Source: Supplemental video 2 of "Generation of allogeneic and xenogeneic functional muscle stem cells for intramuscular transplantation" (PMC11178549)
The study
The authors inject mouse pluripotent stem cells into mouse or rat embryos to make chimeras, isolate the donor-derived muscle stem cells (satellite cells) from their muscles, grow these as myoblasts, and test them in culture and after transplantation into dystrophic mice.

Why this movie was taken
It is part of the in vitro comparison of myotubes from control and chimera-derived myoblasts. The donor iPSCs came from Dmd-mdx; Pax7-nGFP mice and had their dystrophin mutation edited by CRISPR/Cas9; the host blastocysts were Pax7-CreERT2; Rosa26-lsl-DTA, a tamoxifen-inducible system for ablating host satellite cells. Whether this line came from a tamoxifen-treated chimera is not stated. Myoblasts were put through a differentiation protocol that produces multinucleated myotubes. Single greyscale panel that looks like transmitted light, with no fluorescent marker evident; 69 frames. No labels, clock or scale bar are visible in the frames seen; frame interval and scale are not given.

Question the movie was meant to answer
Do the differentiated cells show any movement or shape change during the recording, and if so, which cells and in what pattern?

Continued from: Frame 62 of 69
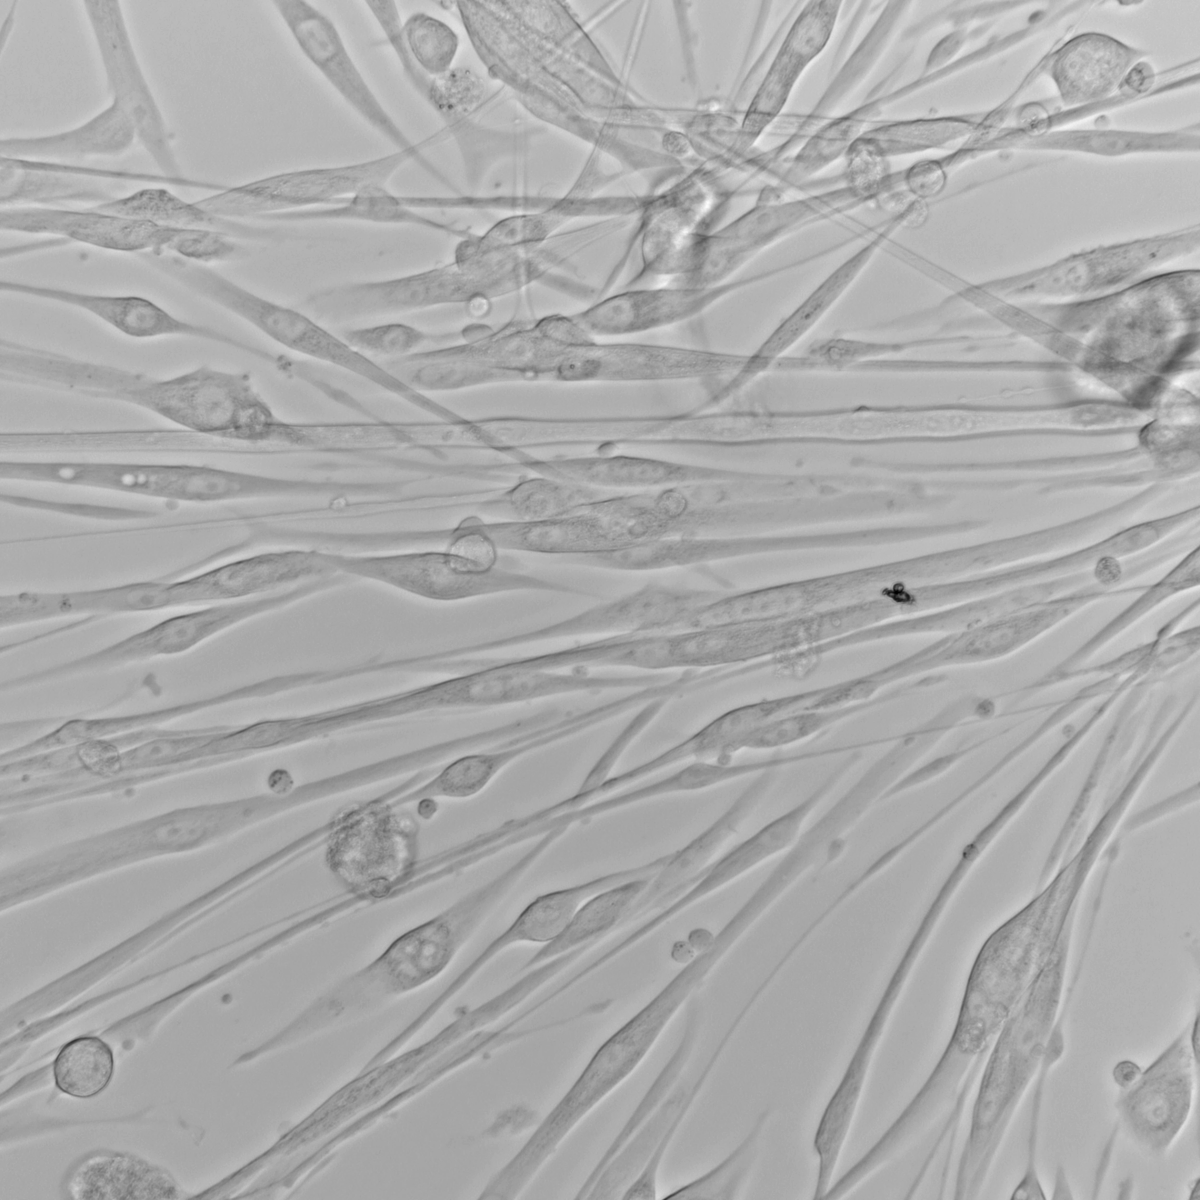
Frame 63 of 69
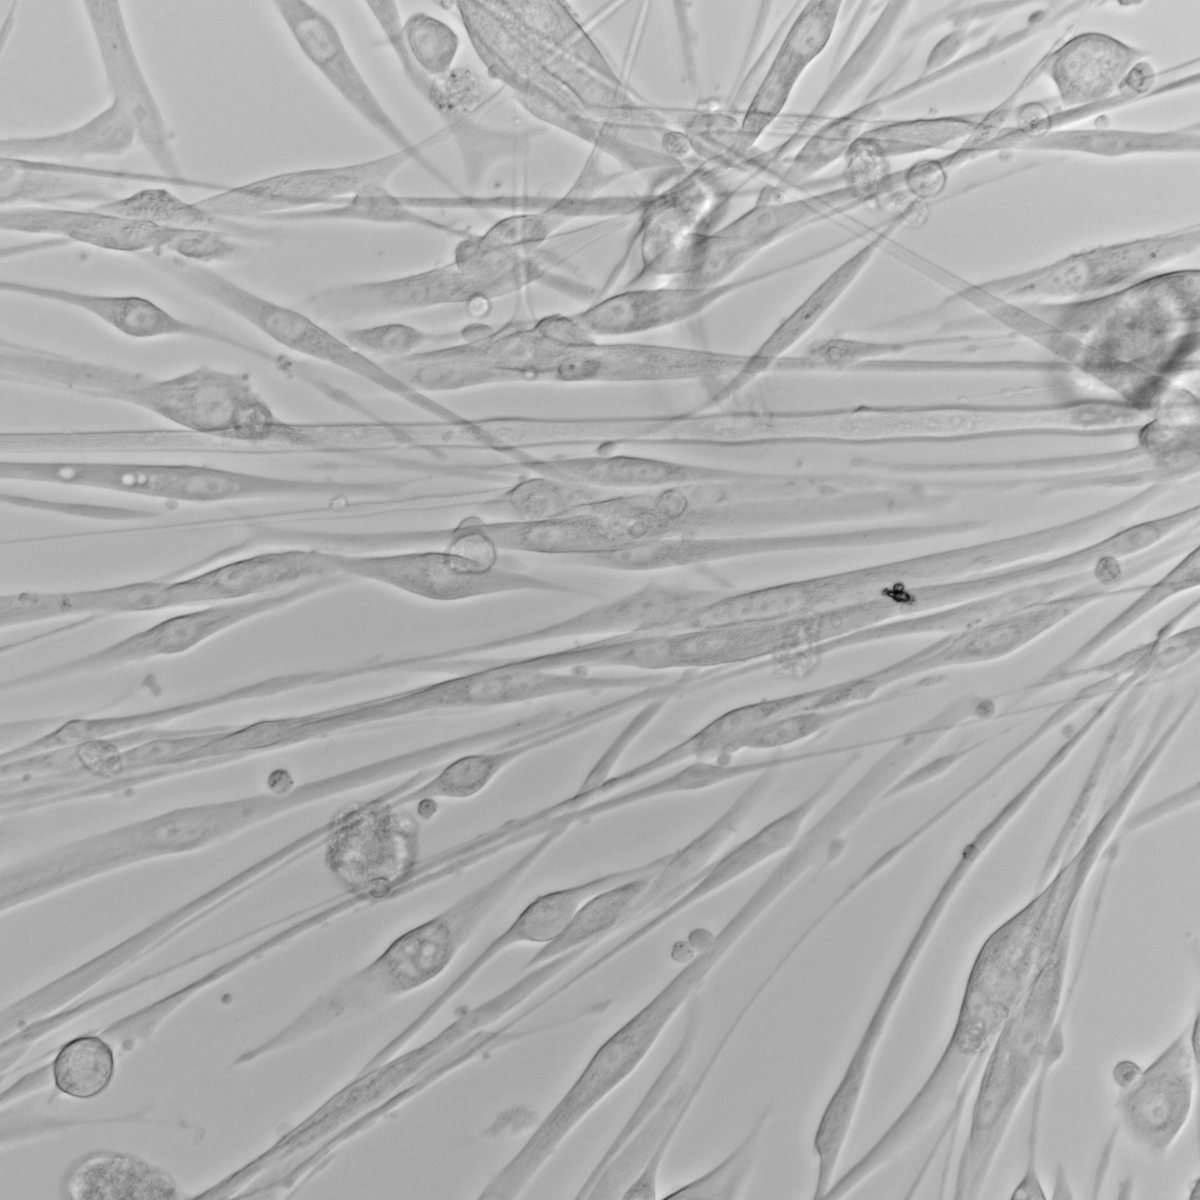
The multinucleated fibre near the round granular cell begins a second contraction in its lower part during this single frame step, before it has fully relaxed from the one three frames earlier. After about forty silent frames it is firing in a short bout, which a membrane held near threshold or a leaky calcium store could produce; neither is measured. The speckled myotube lengthens again after shortening at frame 62.

The myotube below the raised central mass rests close to its relaxed outline, with only a trace of the last swing left, and the broad myotube above the mass and the vacuole-bearing fibre rest too. The outer cluster remains silent. The paired spindle cells, the mononucleated cell with prominent nucleoli and the round granular cell also stay put, so the contracting fibres do not visibly drag them.

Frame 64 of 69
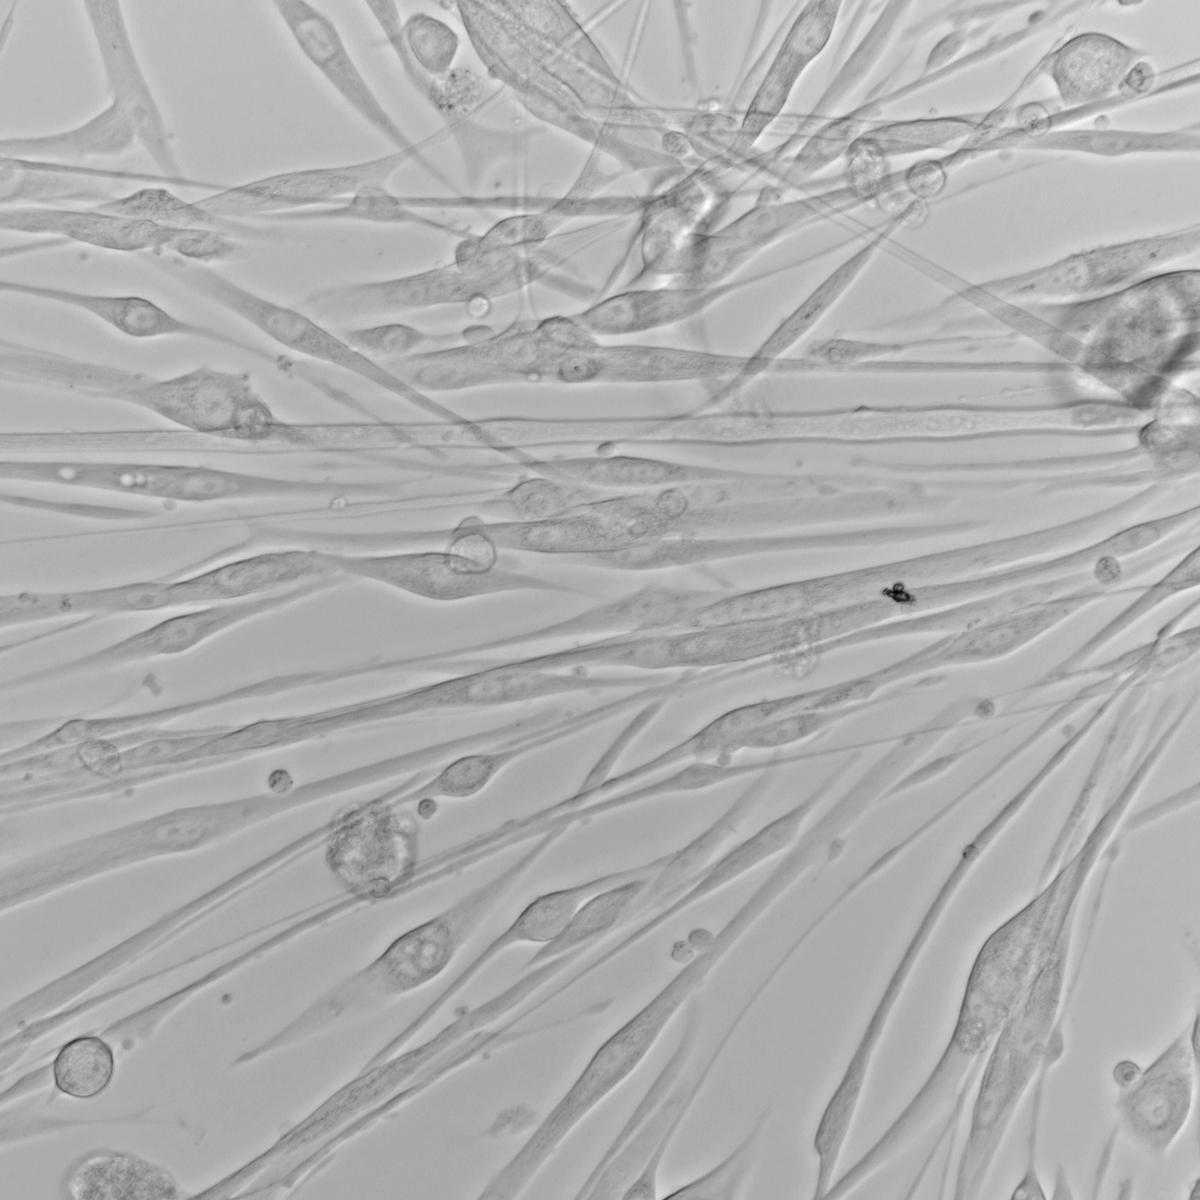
The myotube below the raised central mass slides along its axis toward the larger mass in this single frame step, and the vacuole-bearing fibre shifts with it. The nucleus and refractile body move along the fibre, while the upper-edge cell dips slightly away from the central mass and the broad myotube above stays at rest. This is therefore another beat of the faster, axial rhythm and not the start of a sideways twitch. The length between the nuclei and the thin far part of the fibre shrinks slightly, as axial shortening would produce.

The multinucleated fibre near the round granular cell reaches the peak of its second contraction, and the speckled myotube shortens. Three groups thus move in one step, each with a different recent history, so a single trigger for all is unlikely. The outer cluster and the short spindle cell remain still, as does the raised central mass.

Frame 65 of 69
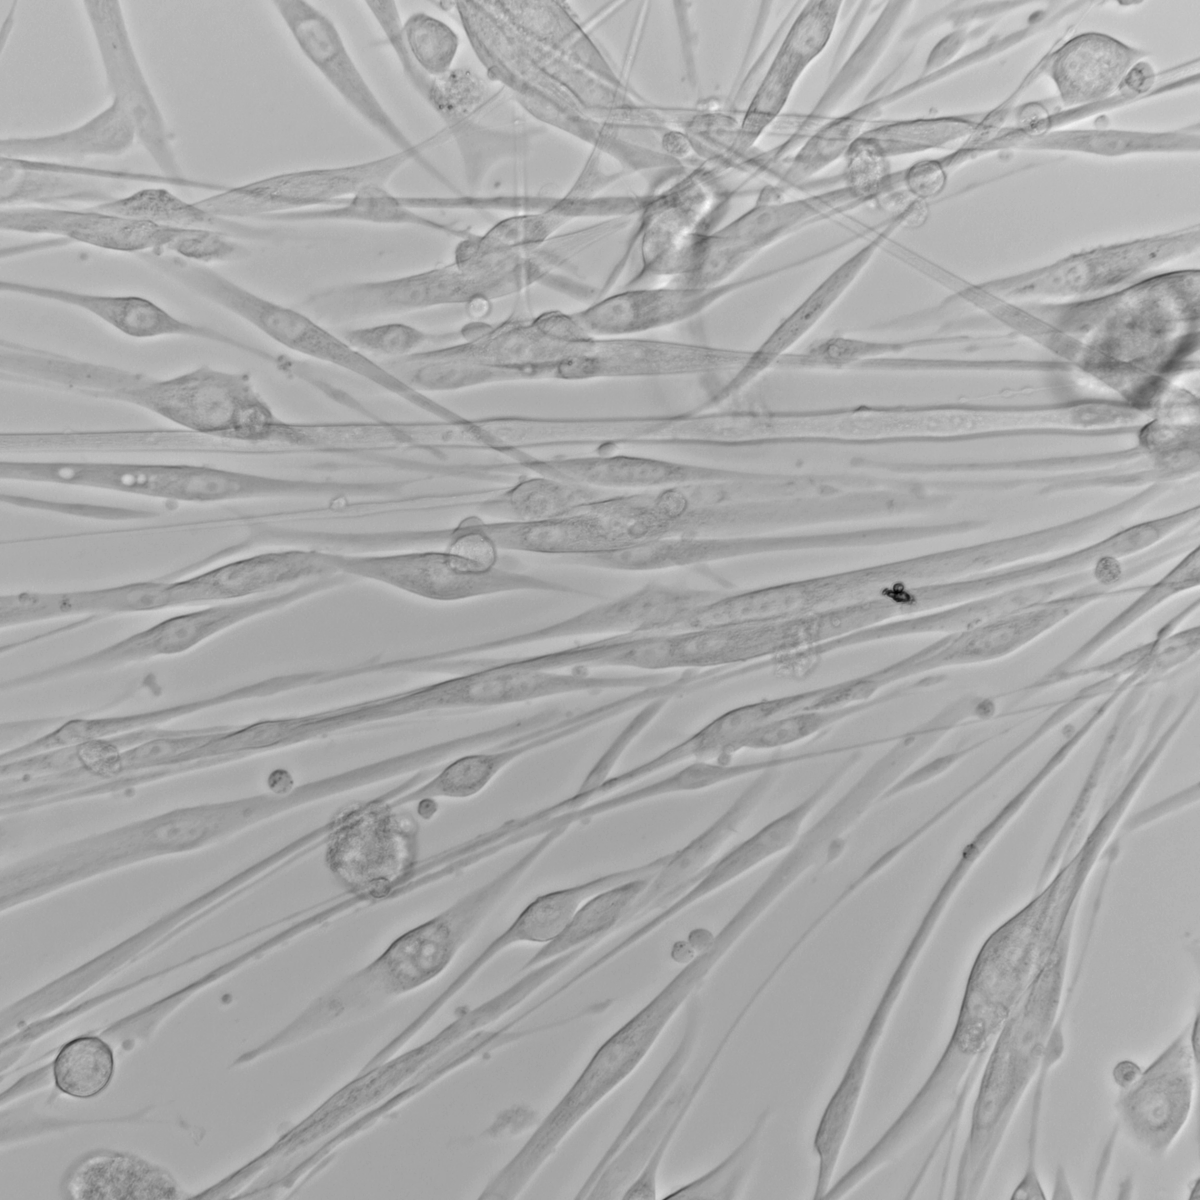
The myotube below the raised central mass twitches sideways strongly in this single step, reversing the axial slide of the step before. The upper-edge cell is lifted toward the central mass, the nucleus with the dark nucleolus and the refractile body are carried back along the fibre, and a dark crease appears beside the nucleus. The nucleus looks shorter, although tilt or focus could contribute. The broad myotube above the mass moves toward it in the same frame, so the pair acts together. The interval since frame 60 is five frames, in line with its recent faster firing.

The swing is mostly across the fibre's axis. A bowed fibre that shortens and straightens would do this, but so would a pull from the out-of-focus processes joining it to the structures above.

The vacuole-bearing fibre relaxes and the lower part of the multinucleated fibre near the round granular cell starts to let go. The debris on the lower fibres and the oblique spindle cell do not move, which rules out drift. Relaxation of this swing has not yet been seen.

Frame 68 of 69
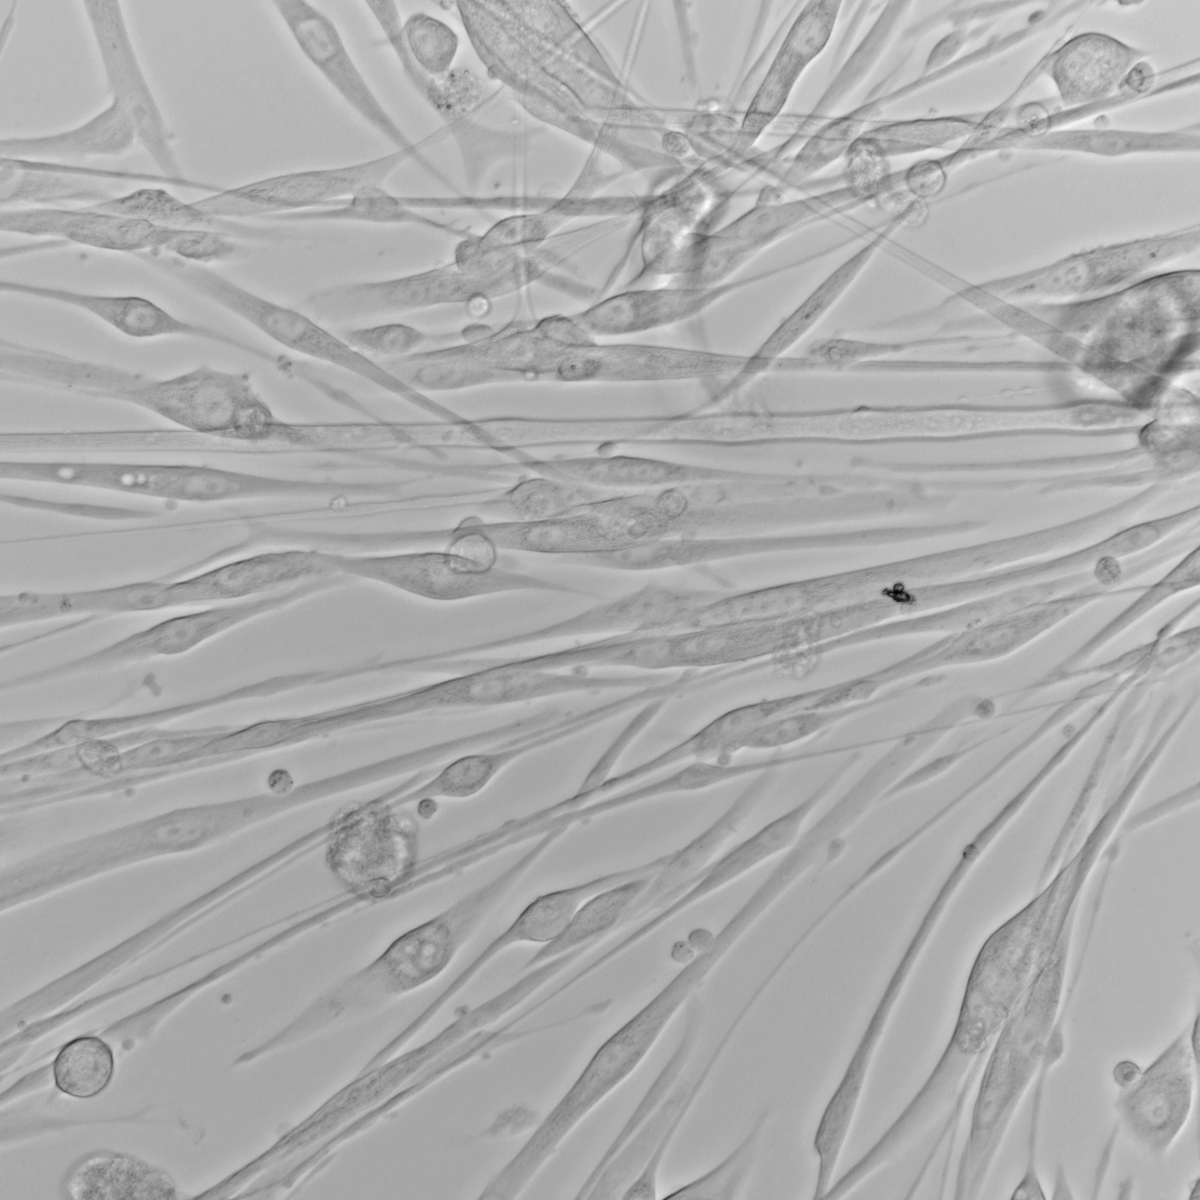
The myotube below the raised central mass relaxes from its strong twitch over two frames. At frame 66 more than half of the sideways swing remains and the crease beside the nucleus persists. At frame 67 an axial slide toward the larger mass, in step with the vacuole-bearing fibre, takes its place. By frame 68 nucleus, refractile body and upper-edge cell are at rest, and the broad myotube above the mass has returned with them.

The outer cluster resumes at frame 68, contracting for the first time since frame 51, and the short spindle cell jerks in the same frame after a long silence. Their silence was therefore not death or loss of contractile ability. A pause in excitability is likelier.

The speckled myotube shortens at frame 67, and the multinucleated fibre near the round granular cell relaxes. The lower myotube's return fits myosin releasing actin as calcium is cleared, probably by SERCA; calcium is not measured. It shows no visible contracture, detachment or membrane blebbing, although that cannot show whether dystrophin is present.

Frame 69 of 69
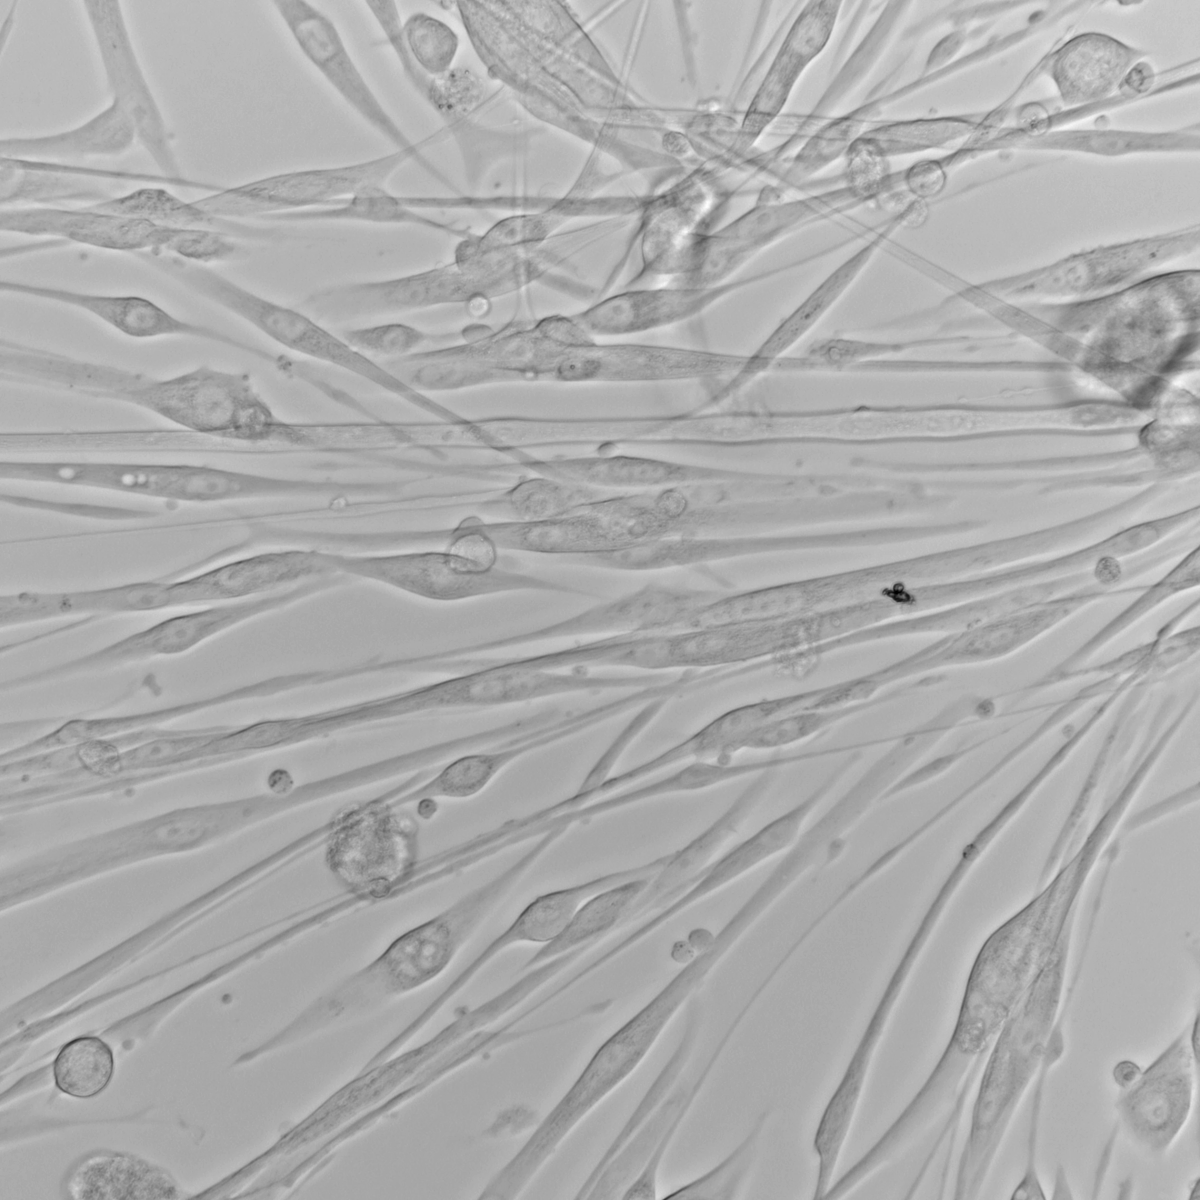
The culture ends with cells at different points of their cycles. The outer cluster and the short spindle cell are relaxing from their contraction one frame earlier, and the speckled myotube shortens once more. The myotube below the raised central mass, the broad myotube above it and the vacuole-bearing fibre are at rest. The mononucleated cell with prominent nucleoli, the round granular cell and the oblique spindle cell show no active movement, as throughout.

Over the whole movie, then, several myotubes contract and recover repeatedly on separate schedules. The lower myotube swings toward the central mass twelve times, together with the broad myotube, every six to eight frames at first and every three to five later. It also slides along its axis about every three frames, with the vacuole-bearing fibre. The outer cluster fires in runs with pauses, and the multinucleated fibre and the short spindle cell fire only occasionally.

This supports working, reversible contraction in a good part of the culture, probably spontaneous and not synchronised across it. It does not show why other myotubes stay quiet, nor whether dystrophin is restored.

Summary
Differentiating myoblasts have formed a mixed culture of multinucleated myotubes among slender, apparently mononucleated cells, many converging on raised masses. Several of these cells contract and relax repeatedly, on separate schedules. In known muscle physiology, calcium released from the sarcoplasmic reticulum lets myosin shorten the fibre, and SERCA clears it; none of these steps is measured here. In other work, Pax7-induced myogenic cells also formed spontaneously contracting myotubes with spontaneous calcium transients (PMC5760720).

The myotube below the raised central mass swings sideways toward the mass near frames 6, 12, 20, 27, 34, 40, 45, 48, 52, 56, 60 and 65, together with the broad myotube above it. It also slides along its axis about every three frames, together with a vacuole-bearing fibre. An outer cluster contracts every few frames, pauses from 42 to 47 and from 52 to 67, and resumes at 68. A speckled myotube shortens about every three frames. A multinucleated fibre near the round granular cell fires near 14, 17, 60 and 64, and a short single-nucleus spindle cell near 8, 14, 18, 22, 36, 41 and 68. The long myotube beneath and the oblique spindle cell do not visibly contract. The cells recover without visible contracture, detachment or blebbing.

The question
Yes, the differentiated cells move. At least six myotubes or groups, and probably one unfused myocyte, deform abruptly and recover, without migration or lasting change of shape. The pattern is asynchronous across the culture, with two pairs that move together within a frame. The paired movement could be shared electrical activation or a mechanical pull, and this movie cannot separate them. With no frame interval, true rates are unknown, and beats shorter than a frame could be missed. The control movie of Pax7-nGFP myotubes also contracts, over more of its field, but the fields are not matched. This movie cannot show dystrophin or identify tamoxifen treatment.

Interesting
1. One myotube carries two movements with different rhythms, a sideways swing shared with one neighbour and an axial slide shared with another. It may be contracting at one rhythm and pulled at the other. I am confident of the two rhythms, not their origin. Cutting the connecting processes with a laser, while imaging calcium in all three cells, would separate pull from firing; dye transfer would test for a shared cytoplasm.

2. The sideways swing speeds up from every six to eight frames to every three to five, while the outer cluster goes silent. My confidence in the change is high, in its cause low. Local excitability or store refilling may drift. Long, timed calcium and voltage recordings, with sodium-channel or ryanodine-receptor blockers, would test this.

3. Activity does not follow fusion simply: a long multinucleated neighbour stays quiet while a single-nucleus spindle cell jerks repeatedly. The quiet fibre may be immature, less excitable or unstimulated, and the spindle cell could be tugged. My confidence is moderate. Electrical pacing or caffeine with calcium imaging, then sarcomeric actinin staining of the same cells, would separate these; comparing corrected and uncorrected fibres would test any dystrophin link.

